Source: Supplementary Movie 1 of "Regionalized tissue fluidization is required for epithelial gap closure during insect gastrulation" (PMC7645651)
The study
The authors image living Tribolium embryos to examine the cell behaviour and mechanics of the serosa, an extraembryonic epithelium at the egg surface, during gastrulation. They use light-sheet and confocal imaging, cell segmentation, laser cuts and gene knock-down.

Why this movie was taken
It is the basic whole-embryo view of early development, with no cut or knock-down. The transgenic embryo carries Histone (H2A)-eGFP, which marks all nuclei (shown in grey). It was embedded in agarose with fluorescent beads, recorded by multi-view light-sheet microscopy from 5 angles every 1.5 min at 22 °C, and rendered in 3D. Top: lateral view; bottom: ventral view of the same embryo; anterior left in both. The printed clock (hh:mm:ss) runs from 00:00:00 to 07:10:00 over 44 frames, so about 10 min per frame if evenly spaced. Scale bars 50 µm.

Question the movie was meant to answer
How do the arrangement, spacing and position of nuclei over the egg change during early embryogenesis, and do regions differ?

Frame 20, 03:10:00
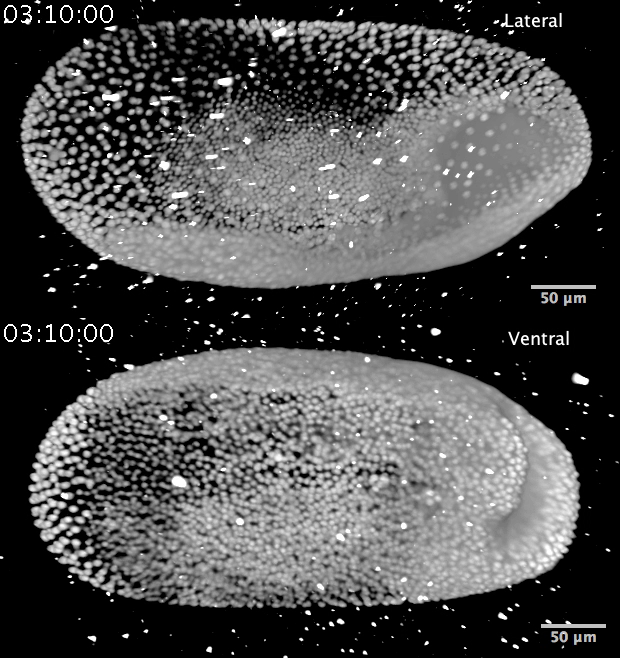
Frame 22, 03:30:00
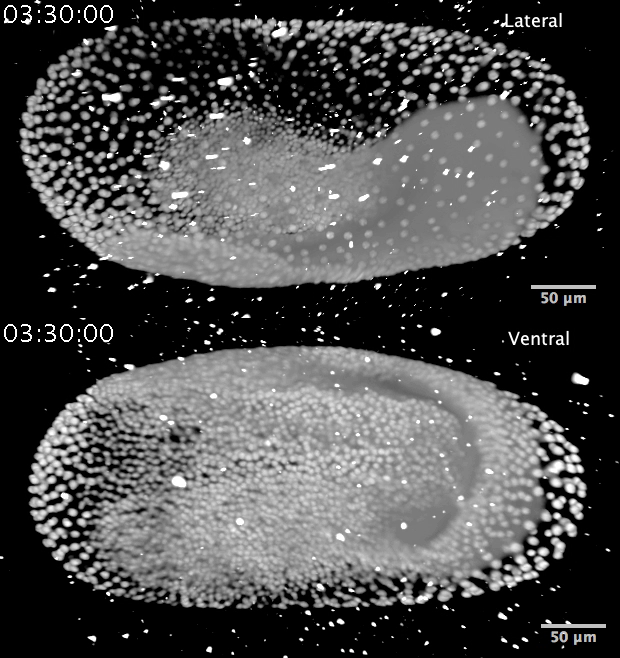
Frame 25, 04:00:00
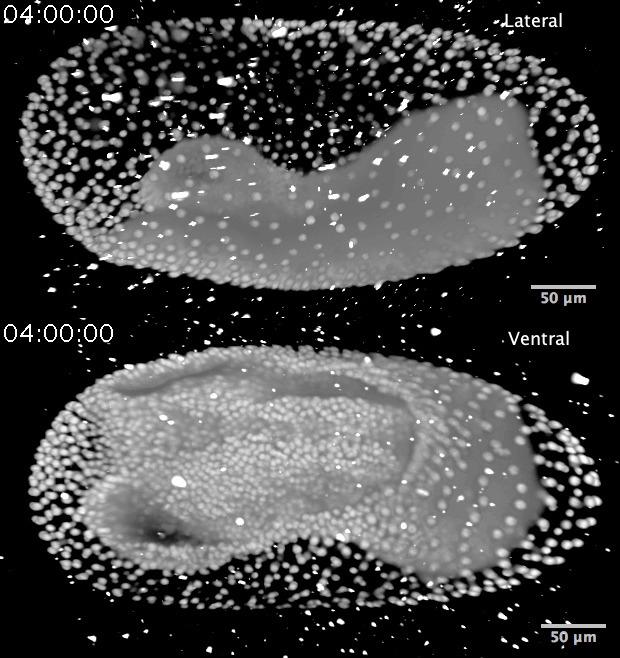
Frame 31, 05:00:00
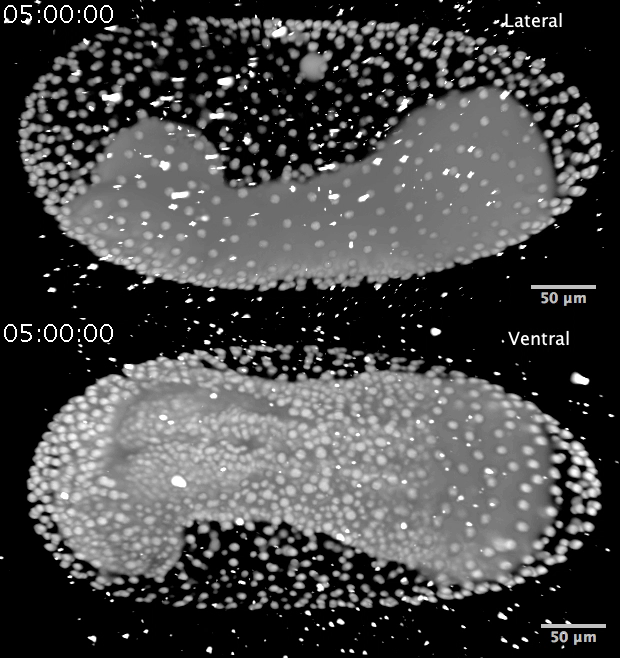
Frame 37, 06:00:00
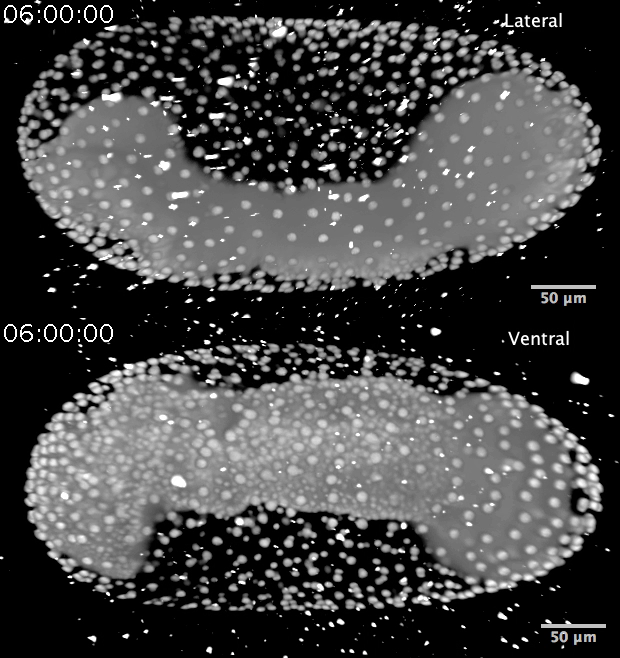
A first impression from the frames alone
A transient rounded body on the dorsal side stays in place while the serosal window closes. Seen: a smooth, round, nuclear-marker-positive body much larger than a serosal nucleus appears by 04:30, is brightest at 04:40-05:00, dims by 05:30 and is gone or nearly gone by 05:40. It hardly moves along the egg. Known: serosal nuclei are single and flat, and yolk nuclei lie beneath them. Inference: it could be a cluster of yolk nuclei rising and sinking, extruded serosal cells, or a local heap of serosa opposite the closing window. Its lifetime spans late closure, so it may be linked to serosal mechanics or yolk flow, but the timing could be chance.

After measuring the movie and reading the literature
A ball in the yolk surfaces, then fades
In one beetle egg, a smooth glowing ball about four nuclei wide appeared for about an hour, apparently just beneath the outer cell layer, stayed almost still while nearby nuclei of that layer moved past, and faded, much like the wandering yolk globules already described in this species.

What cannot be tested comes first: no optical sections are available, so the depth, origin and content of this body are inferred. It is one body in one embryo, and the one fair comparison embryo shows none (0 of 1).

During gastrulation the Tribolium serosa spreads over the yolk and closes ventrally. The first reader noticed a round body on the dorsal side during late closure. It is real: absent in frame 27, clear in frames 28-34, a remnant in frame 35, gone in frame 36. Nuclear brightness and the rendering of the embryo stay level meanwhile, so this is not a display change. At its peak it is about 22 µm wide by the scale bar, about four times a nearby serosal nucleus.

The useful detail is its relation to the serosa. A serosal nucleus is drawn in front of it. Two of two nuclei linked by eye, one over the body and one at its rim, move 15 and 16 pixels posteriorly in frames 28-32 while the body moves 5. Whole-patch matching agrees in direction for the early steps but is weak, and the serosa nearly stops after frame 31. The body thus does not ride with the serosa; I infer that it lies beneath, in the yolk. This argues against a serosal heap, and its growth and fading argue against a bead. Its radius shrinks only from 14 to 11 pixels while its core dims threefold, so fading in place is as compatible as sinking.

The best explanation, at about 70%, is a yolk globule. Round EGFP-containing yolk globules that appear in the Tribolium cortex for 43 minutes on average, wander about 24 µm and sink are published (PMC4117572; also PMC4786423). Shape, duration and small drift fit. Two points do not: that study saw nothing similar with nuclear GFP, and its globules were displaced wholesale during closure, whereas this one hardly moved. A homogeneous giant yolk nucleus remains possible. Durations are approximate, since caption and supplementary table disagree about the sampling interval.

Fig. 1c shows the body at 04:40, unlabelled, and no passage found in text or supplements mentions it. The Movie 3 comparison is limited by projection depth, although an implanted disc was always found.

What is left as new is small: one such body seen with a histone marker. A link to serosal mechanics or window closure is untested. Raw sections through frames 27-36 would settle depth and whether it contains one nucleus, several or none.

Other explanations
1. A cluster of yolk nuclei, or one giant yolk nucleus: about 18%. For: histone marker, brightness close to nuclei. Against: even interior with no separate nuclei, about four times a serosal nucleus in width; deep nuclei in Movie 3 look ordinary in size (by eye). A homogeneous giant nucleus is not excluded.
2. Extruded serosal or other cells in the yolk: about 5%. Against: far larger than a nucleus and no convergence of nuclei noticed by eye; cell loss was not counted, and the 10 min step could hide an origin.
3. Local heap or thickening of the serosa: about 2%. Against: nuclei of the serosa move past it.
4. Bead, outside debris or fusion ghost: about 5%. Against: beads are small, saturated and fixed; the body grows, shrinks and lies behind a nucleus. Raw single views, needed to exclude a fusion fault, are not available.
A causal link to window closure is untested and unsupported: 1 event in 1 embryo.

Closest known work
Nearest: PMC4117572 (opened), Tribolium enhancer-trap lines; dynamic round EGFP yolk globules, mean 43 min in the cortex, then sinking, 24 µm random walks, 65 globules in 3 eggs. Same: shape, brief surfacing, little drift, stage. Differs: EGFP not on histone, many globules rather than one obvious one, nothing similar in the nGFP line, wholesale displacement during closure. Left as new: one such body seen with a histone marker.
PMC4786423 (opened): another Tribolium line, 'wandering yolk globules' with low EGFP; same kind, later stages.
PMC6231767 (opened): serosa-yolk coupling in Megaselia; no such bodies in the passages read.
PMC6047830 (opened): Tribolium yolk nuclei as scattered Tc-srp spots, not large balls.
PMC13569860 (opened): Tribolium gastrulation light-sheet data; no globules in the passages found.

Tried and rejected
A fixed-threshold size confounds fading with shrinking, so radius was refitted at the steepest edge; it shrinks little in the decline, so sinking is not shown over fading. Whole-patch flow matching gave weak scores, so two nuclei were linked by eye instead; no automated tracking was validated. An earlier link to frame 33 (+18 px) was dropped because of a fixed bead. The opening filter merged dorsal-edge nuclei, so small dim patches were not counted. The first Movie 3 detector gave many nuclear clusters and was replaced by one with a positive control.

